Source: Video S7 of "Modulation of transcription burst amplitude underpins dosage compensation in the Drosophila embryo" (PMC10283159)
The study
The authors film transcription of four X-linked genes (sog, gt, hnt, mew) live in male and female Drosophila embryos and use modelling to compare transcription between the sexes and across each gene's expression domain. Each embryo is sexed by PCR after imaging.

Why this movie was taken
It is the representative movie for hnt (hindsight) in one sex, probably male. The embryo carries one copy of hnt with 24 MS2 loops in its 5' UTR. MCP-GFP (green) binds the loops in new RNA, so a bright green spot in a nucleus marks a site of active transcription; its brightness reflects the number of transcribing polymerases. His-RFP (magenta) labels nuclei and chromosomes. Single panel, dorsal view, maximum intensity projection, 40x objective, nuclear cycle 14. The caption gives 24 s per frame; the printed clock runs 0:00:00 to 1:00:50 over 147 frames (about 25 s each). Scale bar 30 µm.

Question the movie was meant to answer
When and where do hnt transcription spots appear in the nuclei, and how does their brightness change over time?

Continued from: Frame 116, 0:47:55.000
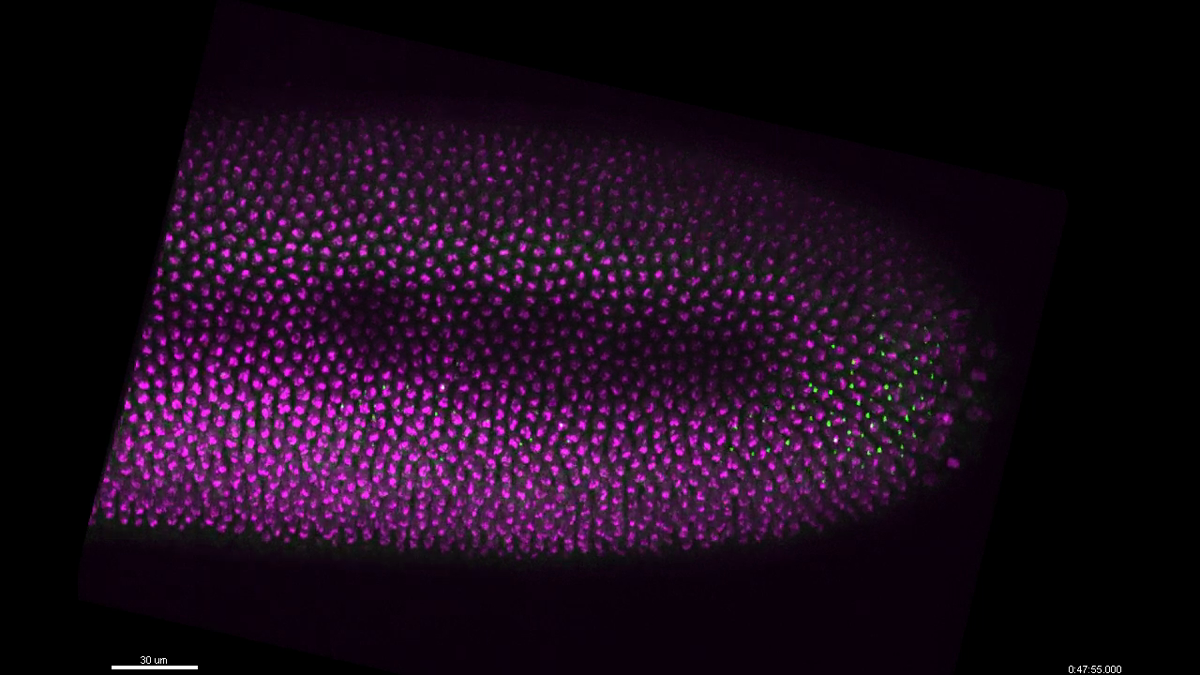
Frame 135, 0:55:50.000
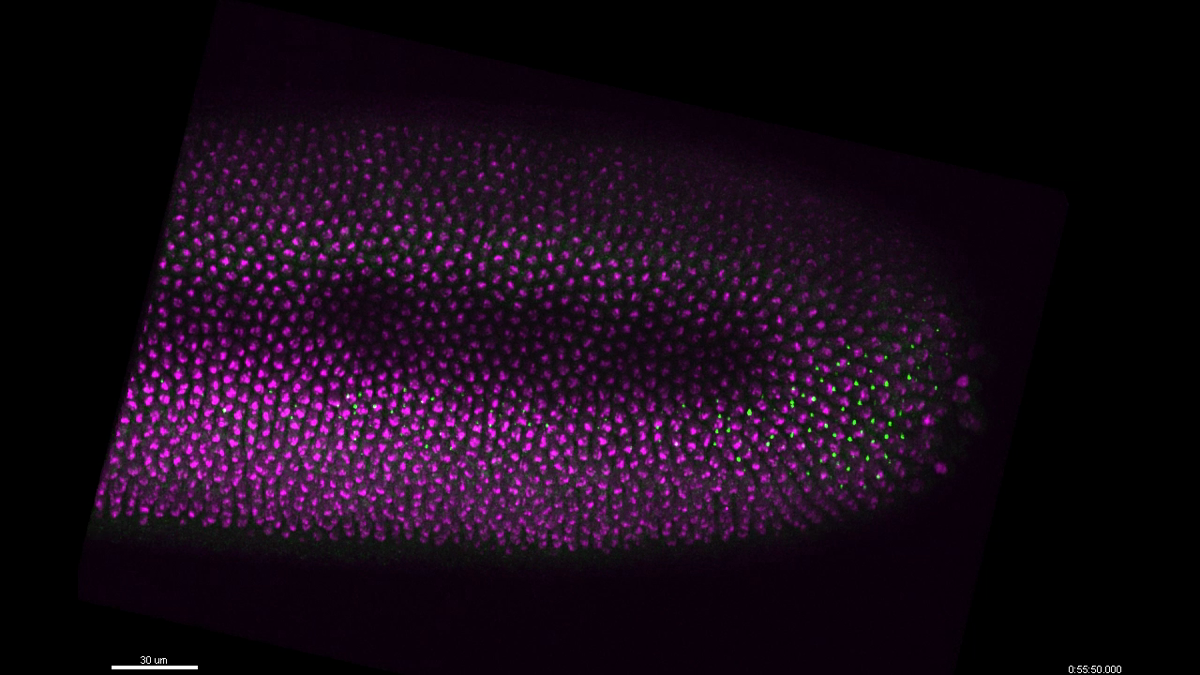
The embryo now extends hnt transcription along a narrow dorsal band joined to the polar domain. The band fills steadily rather than suddenly, from about twenty MCP-GFP spots at 47:55 to about thirty-five by 50:00 and about fifty by 55:50, closing much of the gap to the polar domain. Some spots persist for several minutes, so a few copies are either loading polymerases repeatedly or sustaining longer bursts. The polar domain levels off at about sixty to seventy-five spots and still holds the brightest ones.

Most band spots fall within about 15 µm, roughly four nuclear rows, with no counterpart on the opposite flank. The flanks keep converging on this line, which again marks it as the tilted dorsal midline, so these are probably future amnioserosa nuclei under peak Smad and Zen input. A separate terminal input may still strengthen the polar end.

Many nuclei in the band remain dark, and its spots are dimmer and shorter-lived than the polar ones, so a copy there probably fires less often even about 52 minutes after division. The nuclei near the pole also keep flowing toward the middle of the embryo, another 5 µm or so in this interval.

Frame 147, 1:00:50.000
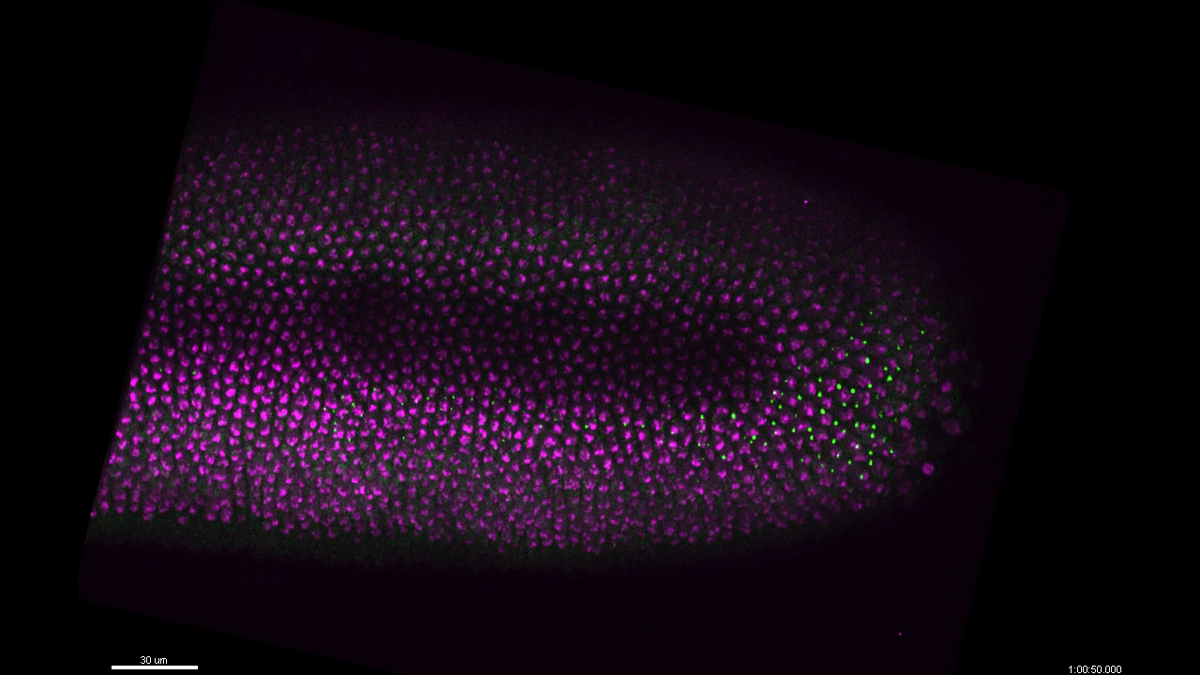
The embryo sustains strong hnt transcription near the visible pole, while activity in the dorsal band stays weaker and changeable. The polar domain keeps about sixty MCP-GFP spots, many bright, so copies there are probably still reinitiating often. The band runs almost continuously from it toward the cut-off end, but its count has stopped rising, at roughly forty to fifty mostly faint spots. Toward the cut-off end several outlying nuclei keep spots until about 1:00:00. The brightest of these, active since about 54:00, is dim by 1:00:25 and gone by 1:00:50, as if its last transcripts were released. Polar spots stay bright, arguing against general bleaching, though tissue movement could dim the band locally.

Nuclei near the pole move another 6 µm or so away from the tip in these five minutes, faster than before, while nuclei at the far end of the band barely move along the axis, so this is tissue flow rather than drift. About 57 minutes after division, the speeding-up may be the start of gastrulation added to the slower flow of cellularization. The flank nuclei near the edge also lose their tidy rows.

hnt therefore begins late, builds fastest near the pole, and then fills a narrow band at lower output per nucleus. This embryo alone cannot show dosage compensation.

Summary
Syncytial nuclei finish mitosis 13 and enter cycle 14, when membranes enclose them. Chromosomes separate in a wave from the visible pole, which the probable pole cells mark as posterior, at about 2:00 to the cut-off end at about 3:20-3:45. Nuclei are round by 5:00, swell to 14:10, and gather His-RFP into intense foci by 22:05-30:00, as expected for chromocenters forming during cellularization. hnt stays silent throughout, so open chromatin is not enough to start it.

The first clear MCP-GFP spot appears at about 34:35, some 31 minutes after division, in one nucleus beside the central strip, followed from 35:50 by a posterior cluster and from 36:15 by a lone flank nucleus. The cluster reaches just over twenty spots by 40:00, fifty by 45:00 and sixty to seventy-five after 50:00. A weaker, patchy band grows steadily along the embryo's axis, from seven spots at 40:00 to about twenty at 45:50, thirty-five at 50:00 and fifty at 55:00. In known dorsal patterning, Smads and Zen activate hnt under peak BMP signalling. The band probably marks future amnioserosa on a tilted dorsal midline, because nuclei of both flanks converge on it; the posterior domain probably has additional terminal input. Neither input is labelled. Posterior nuclei flow about 24 µm away from the tip after 24:00, speeding up in the last five minutes, perhaps as gastrulation starts.

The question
The movie answers this partly. It shows where and when clearly: no sustained spots to about 34 minutes (14:10, 30:00), the first at 34:35-37:55, a posterior cluster at 40:00, and posterior domain plus narrow band at 55:50 and 1:00:50. Brightness is answered only qualitatively. Posterior spots become the brightest and often last more than ten minutes, suggesting frequent initiation; band spots are dimmer and typically last five to six minutes. The lone flank spot brightens by 37:30, stays bright to about 45:50 and is almost gone at 47:55. Tilt, imaging depth, brightest spots at the display ceiling and video compression prevent fair comparison of polymerase number across the domain. The sex cannot be read from the frames, and one embryo cannot test compensation. A second hnt embryo filmed in the same study shows the same order: posterior cluster first, band later and sparser.

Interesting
The posterior domain leads and outshines the band in both hnt embryos. Here it passes twenty spots at about 40:00, the band about six minutes later. The mitotic wave spans only about a minute and a half, too short to explain this, so the two domains may use different enhancers or inputs. The difference is clear; its cause is a guess. Test by imaging the reporter in torso or dpp mutants, or with individual enhancers deleted.

Band nuclei fire unevenly beside dark neighbours; the very first nucleus fires for about three minutes and stops, while the lone flank nucleus stays on for about ten. This may mean chance bursts near threshold, since BMP is known to set how often the hnt promoter switches on [PMC7527239], or Smad input that varies between nuclei. I am fairly confident of the patchiness, less of its cause. Test by tracking each nucleus with labelled Smad and a second hnt reporter.

Two chromosome masses beside the central strip fail to split in mitosis 13, stay condensed as oversized bright nuclei, shrink to remnants by 14:10 and are gone soon after, probably damaged nuclei falling into the yolk. The failed division is seen; the fall is a moderate-confidence inference, because a projection hides depth. Test with deeper stacks, centrosome and DNA-damage markers, and Chk2 mutants, in which such fallout should be reduced.

